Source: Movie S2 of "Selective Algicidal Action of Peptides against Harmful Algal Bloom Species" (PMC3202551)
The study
The authors add synthetic antimicrobial peptides, modified from the Helicobacter pylori peptide HP(2-20), to cultures of several marine microalgae and test whether and how the peptides affect the cells.

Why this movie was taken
It follows the raphidophyte flagellate Chattonella marina, collected from the South Sea of Korea and grown in f/2 medium, after 4 µM of the peptide HPA3NT3 was introduced. It is a single-panel colour light-microscopy video (inverted microscope, Olympus DP71 camera). No fluorescent marker is described for this recording; the paper attributes coloring of the cells to chloroplasts. The printed clock runs from 05'26'54 to 05'28'05, apparently hours, minutes and seconds, so about 71 s. The exact moment of peptide addition relative to this clock is not stated. Scale bar 50 µm. No untreated cell is described as part of this movie.

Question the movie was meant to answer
Does the morphology of a C. marina cell change after the peptide is introduced, and if so how, where and over what time?

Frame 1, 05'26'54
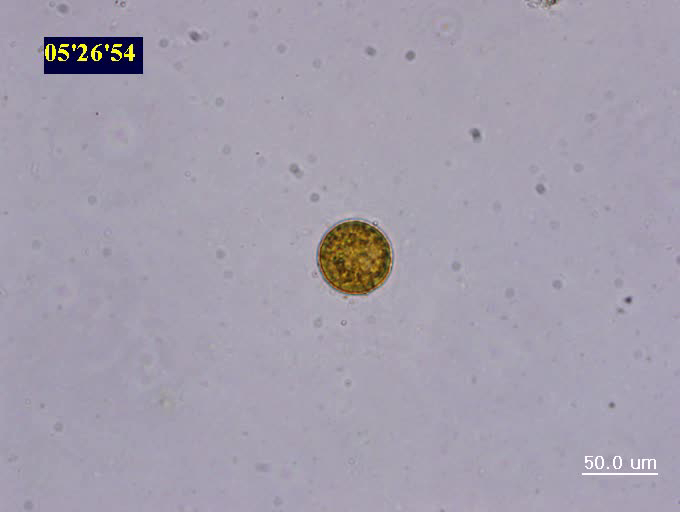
Chattonella marina is a single-celled raphidophyte with no rigid cell wall: only its plasma membrane, a polysaccharide-rich glycocalyx (PMC8868398) and the underlying cortex separate the cytoplasm from seawater. A healthy swimming cell is typically ovoid to teardrop-shaped, driven by two flagella, with many chloroplasts packed in its outer cytoplasm. It must hold that shape and its volume by cytoskeletal support and by controlling ion and water flow across the membrane. HPA3NT3 is cationic and amphipathic; it binds lipid vesicles strongly, is thought to form pores in bacterial membranes and also lyses red blood cells (PMC7460559), so the experiment asks whether this exposed surface can withstand it.

The cell has already lost, or does not show, the usual elongated form: it is almost a perfect sphere about 48 µm across, and no flagella can be made out. If unflattened, that sphere holds more volume than elongated cells of the average sizes measured in eight C. marina complex strains (55–87 µm long, 26–33 µm wide; PMC8533342), so it has probably swollen as well as rounded before this frame. A naturally large cell, flattening, or rounding from handling could also explain it, and there is no earlier frame or untreated cell to compare. The cell is still intact at this resolution, with a smooth, continuous edge and pigmented chloroplasts filling the interior. Whether its membrane is already permeable cannot be judged from shape alone.

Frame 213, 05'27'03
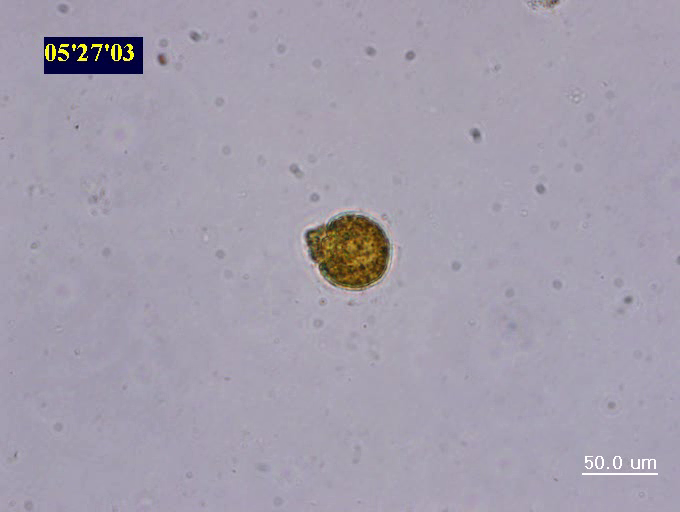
The cell's surface has given way at one place, and its peripheral cytoplasm is being pushed out. For about seven seconds the sphere held at 48–49 µm with no measurable swelling. By 05'27'02 the edge on one side had turned slightly uneven, and about a second later a lumpy, chloroplast-bearing mass bulged roughly 8 µm beyond the sphere there, with a notch on either flank. The rest of the outline stays round and smooth.

A quiet phase followed by abrupt local failure suggests that the membrane and cortex weakened until one patch could no longer hold against internal pressure. Peptide-induced leakiness, with ions and water entering, would probably do this; the steady diameter shows no swelling in these seconds but does not exclude swelling finished before the recording, and a local cortical tear could look the same. The ragged bulge edge fits chloroplasts herniating through a breach better than a smooth, clear bleb, though a thin membrane could still cover them. Most of the pigmented contents remain inside.

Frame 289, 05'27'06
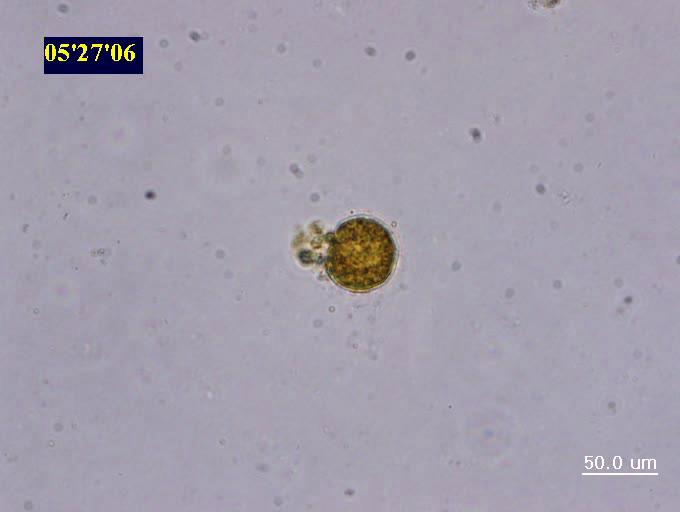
The cell is now losing cytoplasm through the breach, as the bulge breaks up into separate pigmented bodies outside the sphere. Within about a second, the compact mass rounded into a lobe and then resolved into several bodies with clear gaps between them. They then spread more slowly, to roughly 20 µm from the cell edge. These are probably chloroplasts, alone or in small cytoplasmic droplets. Their separation weakens the idea that one continuous membrane covers the mass, though each could have its own. They stay clustered by the breach, perhaps held by mucus or cytoplasmic strands. Some look paler and blurred, from disintegration or lying out of focus.

The main body remains densely pigmented, round and about 48 µm across, so release is still local and partial. Its edge beside the cluster looks rounder again, suggesting a narrow or partly closed opening. Late on, the body shifts about 5 µm away from the cluster, which could be recoil from expulsion or simply drift.

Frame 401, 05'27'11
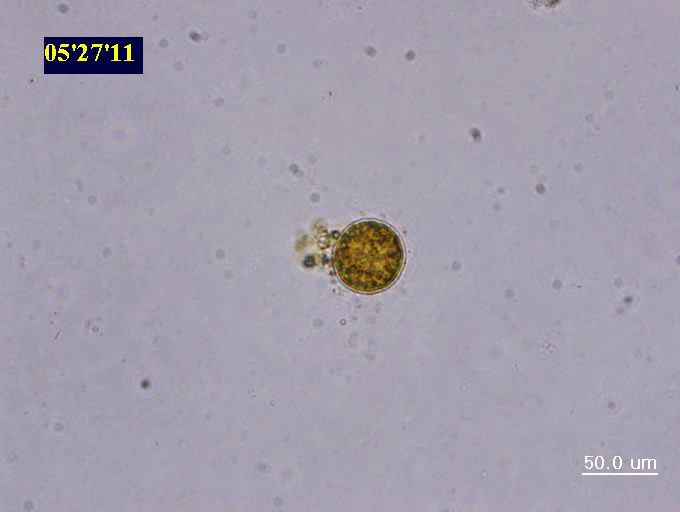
The outflow has nearly stalled: over about five seconds the cell releases no obvious new wave of chloroplasts, and the bodies already outside keep roughly the same arrangement. The cell's edge beside them now looks round and almost continuous, so the breach has probably narrowed or resealed. A first burst that relieved internal pressure, or chloroplasts plugging the opening, could also stop the flow. A closed outline does not show that the membrane has regained its barrier to ions and water.

The cell body moves about 6 µm away while the outer dark body in the cluster stays almost where it is, so the two are separating, though some material still touches the surface. The motion is fastest at first and then slow, so early recoil cannot be excluded, but nearby small bodies move the same general way and drift probably carries most of it. The body is about 47 µm across, perhaps 1 µm narrower than before the breach, which fits the loss of some contents and gives no sign of swelling. Its clear rim and clumped pigment stand out more, which may mean chloroplasts are pulling inward from the membrane, but a focus change could do the same and could account for part of the narrowing.

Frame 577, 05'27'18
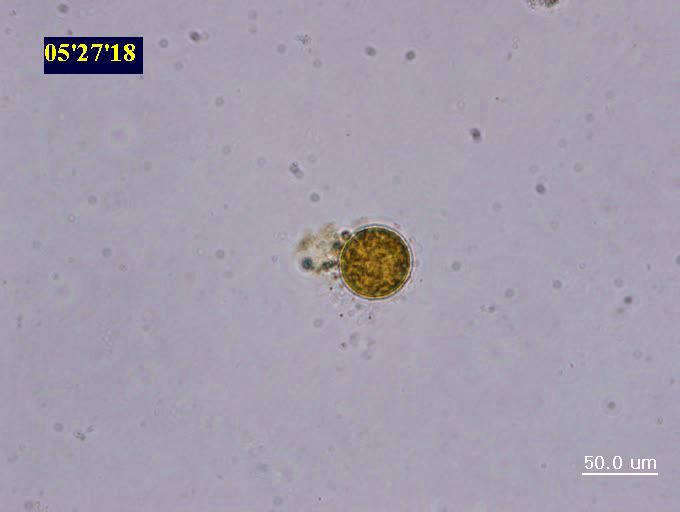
The cell stays in the partly emptied state and pauses further release of chloroplasts: over these seven seconds no new bulge forms and no obvious pigmented wave leaves. Its outline remains round and about 47 µm across, with dense pigment inside, so the remaining cortex still holds the body together even though one region failed. The surroundings do change: small colourless vesicle-like bodies and dark granules gather along the margin next to the breach, with a few elsewhere on the edge. They may be leaked cytoplasm, membrane vesicles or discharged mucus and glycocalyx, although drifting particles that stick could add to them.

The expelled pigment is changing more than the cell. Its paler bodies lose their outlines and merge into a granular haze, while several dark, compact bodies persist. The pale ones may be swelling or breaking down in seawater, though defocus could contribute. The cell moves about 6 µm, mostly early and then more slowly, while the outermost dark body does not move. The cluster therefore stretches but still reaches the surface, consistent with sticky mucus or cytoplasmic strands, or with part of it adhering to the dish.

The clear rim is now no wider, perhaps narrower, which gives no support for chloroplasts pulling inward.

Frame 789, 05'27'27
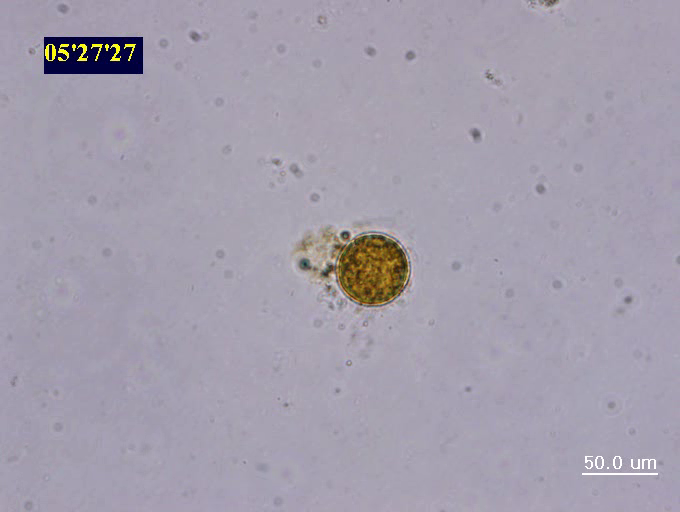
The cell remains in its arrested, partly emptied state: for another nine seconds no new bulge forms and no fresh wave of chloroplasts emerges. Its body stays round and about 47 µm across, so any continuing leak of ions and water is not producing measurable swelling or shrinkage. Pressure and cortical resistance may be near balance, but the membrane could still be permeable. The fringe of colourless vesicle-like bodies beside the breach thickens, so small material is probably still leaving or collecting at the surface even though chloroplasts are not.

The body slides about 5 µm sideways past the expelled cluster, in the same general direction as small particles carried by the water. This strengthens drift over recoil. The outer dark body and a small round one near the breach barely move, so the small body now stands clearer of the cell edge. At least part of the expelled material is therefore probably stuck to the dish or held in mucus, while other strands still touch the cell.

Inside, dark pigmented patches stand out more around the periphery. Chloroplasts may be clumping, though slight rotation or refocusing could explain this.

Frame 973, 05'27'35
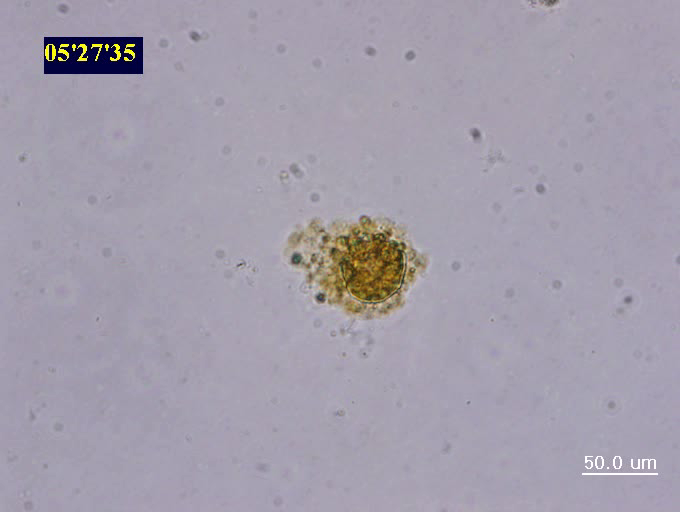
The cell is now failing around almost its whole margin, and its peripheral cytoplasm is coming off as a chloroplast-rich layer. The outline held for about two more seconds, then roughened on the side just beyond the first breach at about 05'27'30; a second patch far from it followed within about a second. Within two seconds of onset, rounded pigmented bodies, probably chloroplasts or small droplets carrying them, studded most of the circumference. They then loosened into a halo nearly 70 µm across, so the earlier arrest was a pause, not lasting balance or repair. One dark, compact body shed from the margin on the breach side moves out to lie near the dark body from the first release.

A core about 42 µm wide remains, with a sharp, curved boundary on the side away from the roughest region and a broken one elsewhere. It could be an inner cytoplasmic boundary exposed as the outer layer detached, or surviving, shrunken plasma membrane; brightfield cannot tell.

The cell held at about 47 µm until the margin failed, so widespread weakening of membrane and cortex, probably by the peptide, fits better than gradual ballooning at this stage, although a small pressure rise in an already taut cell could have triggered it. The halo stays close, perhaps held by mucus or cytoplasm.

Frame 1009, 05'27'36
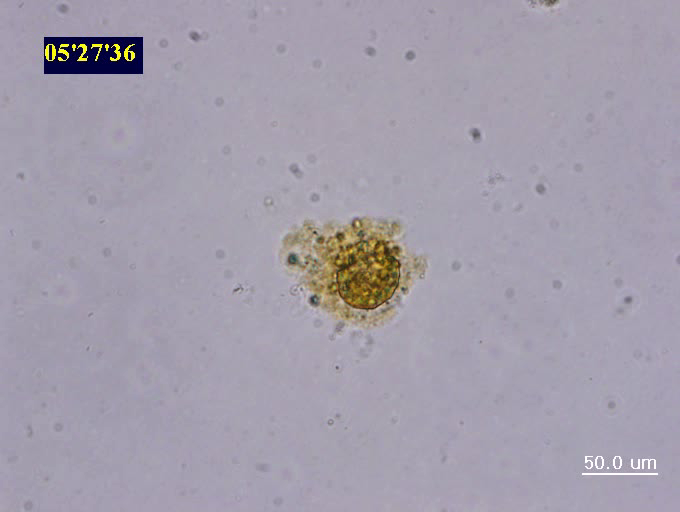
The cell's remaining core is coming apart on one side: within about a second, chloroplasts on its rough flank loosen into a fan reaching into the halo. On the opposite side, the smooth boundary shifts about 5 µm away from that fan. Its curve holds at about 42 µm wide, so one part of the surface still contains the contents while another does not. The core may be emptying through the open flank, or its boundary may be slipping past chloroplasts that lag behind. Suspended particles move the same way, and faster, so drift can explain the shift without recoil.

Around the core, many of the distinct rounded bodies have faded into a paler, granular layer, while two dark bodies on the first-breach side persist, one from the first release and one shed when the whole margin failed. Released chloroplasts or droplets are probably swelling and bursting in seawater, as suspected after the first release, though refocusing, which also turns the core's bright rim dark, could blur them too. The halo spreads only slightly, so this second is mainly breakdown and loosening, not forceful ejection.

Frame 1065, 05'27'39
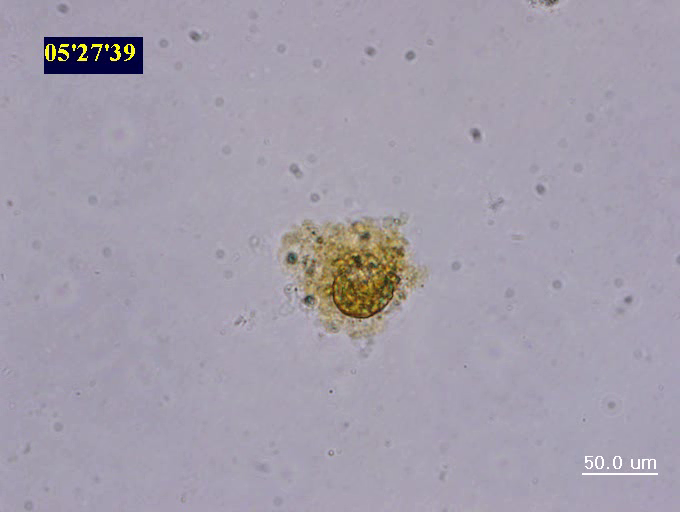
The cell's core is now an open cup, its contents spilling and breaking down on the unsupported side. The smooth boundary slides about 6 µm farther from the open flank, mostly in the first half of these three seconds. It keeps its curve and roughly 42 µm width, so whatever bounds it, membrane or inner cytoplasmic layer, still holds together there. Suspended particles move the same way two to three times farther and at a steadier rate, so drift probably carries the cup while sticky cytoplasm or mucus restrains it.

Chloroplasts beyond the cup's rim lag behind, and many of the compact, round ones there have dissolved into pale, granular material. This loss of outline now reaches the core's mouth, supporting progressive breakdown, probably osmotic swelling and rupture of chloroplasts or droplets, over simple scattering, though defocus may add to it. The two dark bodies persist, nearly stationary. The halo's far edge barely advances, so there is no sign of forceful ejection.

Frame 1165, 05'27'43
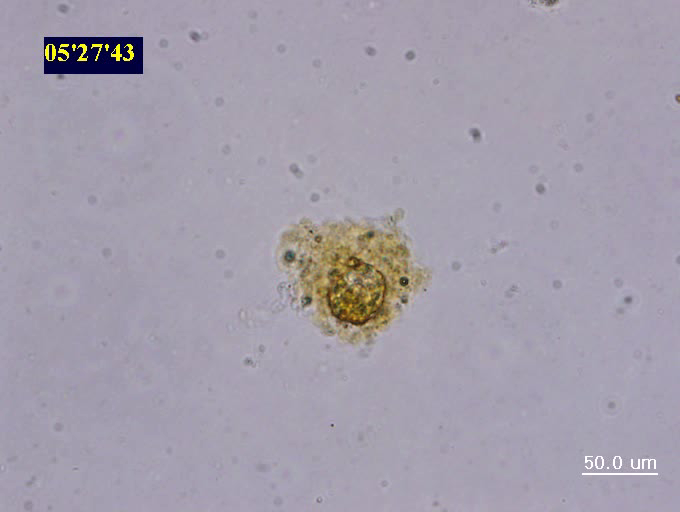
The core sheds another chloroplast-bearing layer, this time from part of the smooth boundary that had still been holding. Within the first half-second, that flank breaks into beads. They bulge outward by 05'27'40, then separate and mostly fade into pale granular material over the next second or two. One compact dark body remains there, its identity uncertain, joining the two near the first breach.

A smooth curve is visible inside the beads as they loosen, and the core narrows from about 42 to 37 µm. This repeats the earlier whole-margin failure on a smaller scale and favours successive inner cytoplasmic boundaries being exposed over a single surviving plasma membrane, although retraction or resealing could also round off the remnant.

The core's formerly open side now shows a paler, chloroplast-poor area with a nearly continuous, uneven rim, so "open cup" no longer describes it well. The pale area may be exposed inner cytoplasm, a vacuole or a space left by lost chloroplasts. The halo barely expands, which again suggests local failure and breakdown rather than forceful bursting.

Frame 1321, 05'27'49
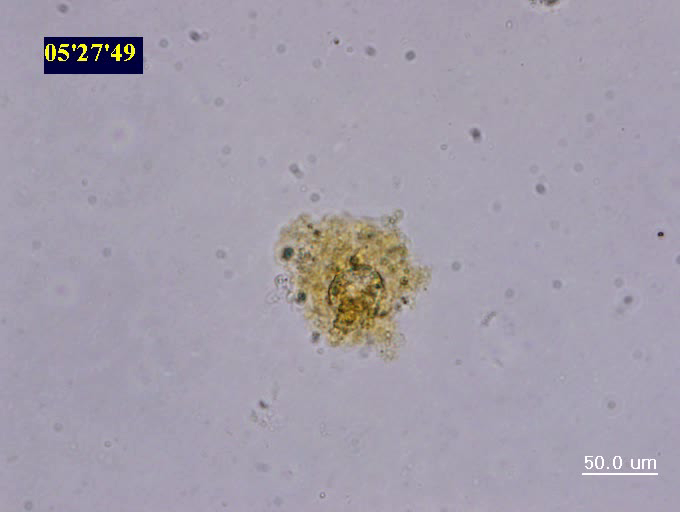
The core has now ruptured at the end packed with chloroplasts, letting the last dense pigment spill into the halo. Two smaller changes came first. The flank facing the first breach roughened into beads and smoothed again within about two seconds, and off the opposite flank a granular lobe spread until the halo edge there stood about 13 µm farther out, so pigmented material was probably still leaking or loosening on that side. The core held a closed edge until about 05'27'48, tapering toward the chloroplast-rich end while its pale area became clearer. Within about a second and a half, the boundary there broke and a lumpy mass slumped roughly 8 µm outward. Slow deformation followed by abrupt local failure repeats the first breach on a smaller scale.

The failed end had been the smooth side, while the formerly open side now carries a continuous arc around the pale area, still about 37 µm across. That supports resealing or a separate inner boundary there, possibly a vacuole membrane, though brightfield cannot identify it. The two dark bodies on the first-breach side persist, but the newer one on the opposite flank has lost its compact outline, probably by breaking down or leaving focus.

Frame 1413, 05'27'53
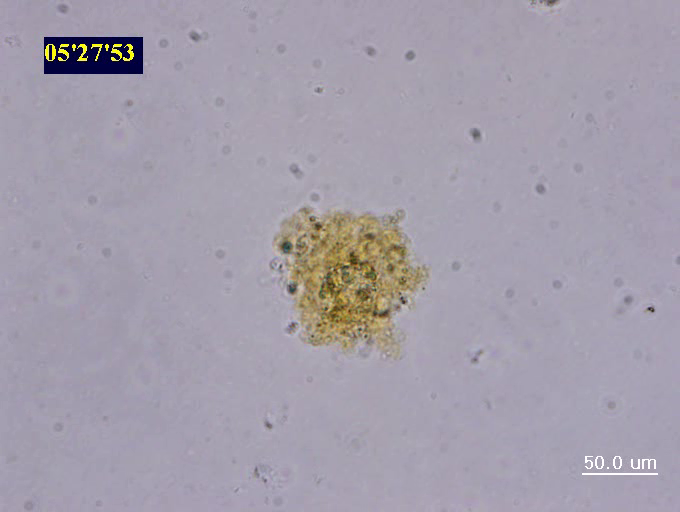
The last visible boundary of the core is now breaking up, so the core and halo are becoming one mass of cell contents. The ruptured end goes first: over about two seconds its dense pigment loosens into grains, probably as chloroplasts swell and break down, and the halo edge beyond it moves out by roughly 6–8 µm. The arc around the pale area stays clear until about 05'27'51, then becomes beaded and interrupted, leaving a ring of dark bodies and fragments.

Any resealing there was therefore short-lived. Several rounded bodies now occupy the formerly pale area; they may be chloroplasts or vesicles moving in as the partition fails, or bodies brought into view by a focus change.

The arc's position is roughly kept as it breaks, and much of the halo's edge barely advances. This favours disintegration in place over a pressure-driven burst, with mucus or cytoplasm probably holding the debris together. The debris spreads only beyond the ruptured end and on the side near the first breach, where the two persistent dark bodies shift by about 4–7 µm along that flank.

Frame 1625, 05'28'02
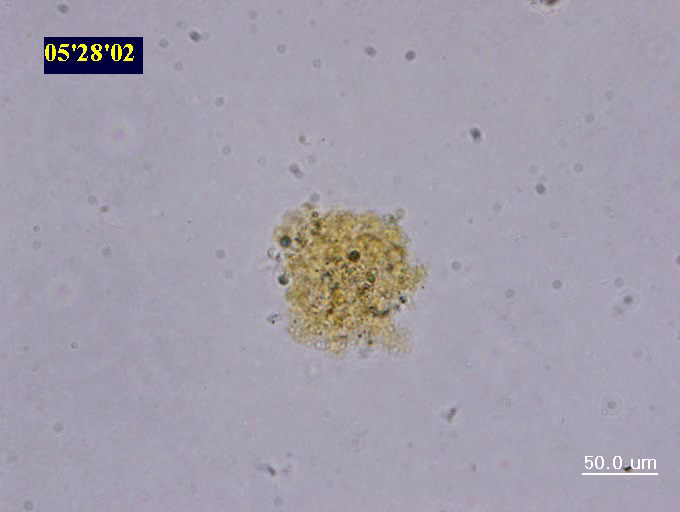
The last internal partition is now gone, leaving no recognisable cell, only a mass of mixed contents. The ring around the former pale area fragments mostly within the first two to three seconds. Its remnants then fade more slowly, and granular pigment fills the space. A short, dark curved strip at one edge of the former core persists and may be a scrap of boundary, but nothing encloses the contents, so the mass can probably no longer keep ion or water gradients and recovery is very unlikely. From first breach to loss of this partition took just under a minute.

Breakdown of the contents continues unevenly. One dark body, roughly 8 µm wide, stands out in the former core and then fades by about 05'27'59, while its neighbour becomes darker and rounder. These may be chloroplasts or pigmented droplets that rupture at different times, though moving through focus could do the same. The two bodies near the first breach persist.

The mass stays roughly 100 µm across, loosening by several micrometres on its first-breach side, while suspended particles drift some 40 µm past it, so mucus or sticky cytoplasm probably binds it together and to the dish.

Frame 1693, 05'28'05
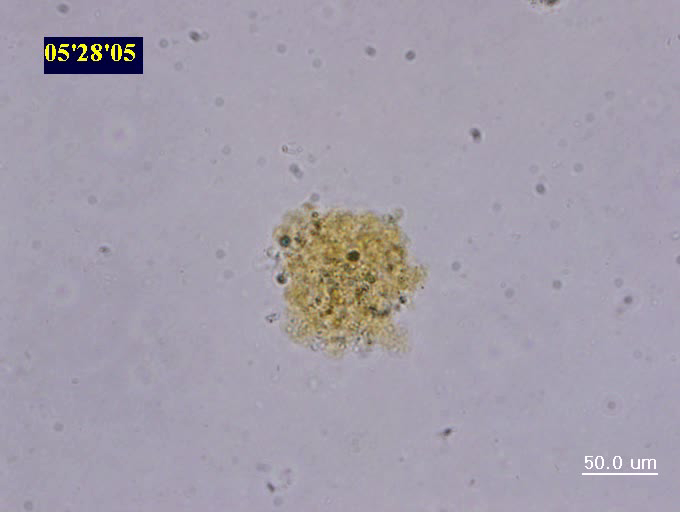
The cell's collapse has run its course on this timescale: the contents now sit as a nearly static, unbounded aggregate, with no boundary re-forming and no new burst. The mass stays about 100 µm across, and the dark body in the former core and the two near the first breach persist. Slow breakdown may continue at one margin, where the material looks slightly paler and small, clear rounded bodies show more distinctly. These could be vesicles or chloroplasts losing pigment, but a small focus change could look the same.

A drifting particle moves about 12 µm in these three seconds while the mass barely shifts, again suggesting that mucus or cytoplasm anchors it. With the gradients presumably gone, little would remain to drive further expulsion.

The stepwise loss of containment fits peptide damage to membrane and cortex, probably in a cell that was already swollen and taut when recording began, since no further widening came before the first rupture. Without an untreated cell, however, this movie alone cannot prove cause, or show pores directly.

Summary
*Chattonella marina* has no rigid wall, so its plasma membrane and cortex must hold in chloroplast-rich cytoplasm while ion and water flow are controlled. At 05'26'54 the cell is already a sphere about 48 µm across, probably swollen: an unflattened sphere this size exceeds the volume of elongated cells of the average sizes reported for *C. marina* complex strains (55–87 by 26–33 µm; PMC8533342). Around 05'27'02–03 one patch gives way, and by 05'27'06 chloroplast-bearing material separates outside it. Chloroplast release then pauses, with the outline round and about 47 µm wide, until about 05'27'30, while small colourless bodies gather at the margin. The margin next fails around nearly its whole circumference, leaving a bounded core about 42 µm wide inside a pigmented halo by 05'27'35. The core sheds another layer at 05'27'39–43, a lobe spreads off one flank, and the core ruptures at its chloroplast-rich end at 05'27'48–49. Its last arc breaks up from about 05'27'51 and is gone by 05'28'02. By 05'28'05 a nearly static aggregate about 100 µm across remains. Weakening of membrane and cortex by the peptide, with osmotic breakdown of released chloroplasts, is the probable mechanism; neither pores nor ion flow are visible.

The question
Yes, the cell's morphology changes drastically: the intact sphere becomes an unbounded mass of contents. The change starts at one site on the margin (05'27'03), spreads around most of the surface (05'27'30–35), then proceeds through the core (05'27'36–05'28'02). First breach to loss of the last partition takes just under a minute. The movie answers how, where and how fast clearly for this one cell; compare 05'26'54, 05'27'11, 05'27'36, 05'27'49 and 05'28'05. It answers only partly whether the peptide is responsible, because there is no untreated cell and no stated addition time. The companion movie with the related peptide HPA3 also lacks an untreated cell, but nearly all its cells are round at the start and they visibly swell: three isolated ones widen by about a quarter within some ten seconds, then shrink partly, and most hold together through the minute. Swelling before rupture is therefore plausible here, though the delay from exposure and the cause of the initial rounding remain unknown.

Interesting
First, about 25 s separate the first release from general failure. The breach may have been plugged or briefly resealed, or pressure relieved. The pause in chloroplast release is clear, its cause uncertain; the growing colourless fringe hints that smaller material kept leaving, or that drifting particles stuck there. A membrane-impermeant dye could show whether leakage continued; varying external calcium or osmolarity would test resealing and pressure.

Second, smooth boundaries reappear inside shed layers, and an arc about 37 µm wide surrounds a pale area at 05'27'49. These could be an inner cytoplasmic boundary, a vacuole membrane or resealed plasma membrane. I am confident of the boundaries, but not their identity. Membrane and vacuole dyes with confocal imaging, or electron microscopy of cells fixed mid-collapse, could distinguish them.

Third, the debris stays together while particles drift past, and a few dark bodies persist while most pigmented ones fade. One was expelled at the first breach and stayed almost fixed while the intact cell slid away; another came off the margin during the general failure. Mucus or glycocalyx probably binds the mass, and the dark bodies may be resistant chloroplasts or other droplets. Cohesion is fairly certain, identities are not. Lectin staining and polysaccharide-digesting enzymes would test binding; chlorophyll autofluorescence with focal stacks would test identity and exclude defocus.

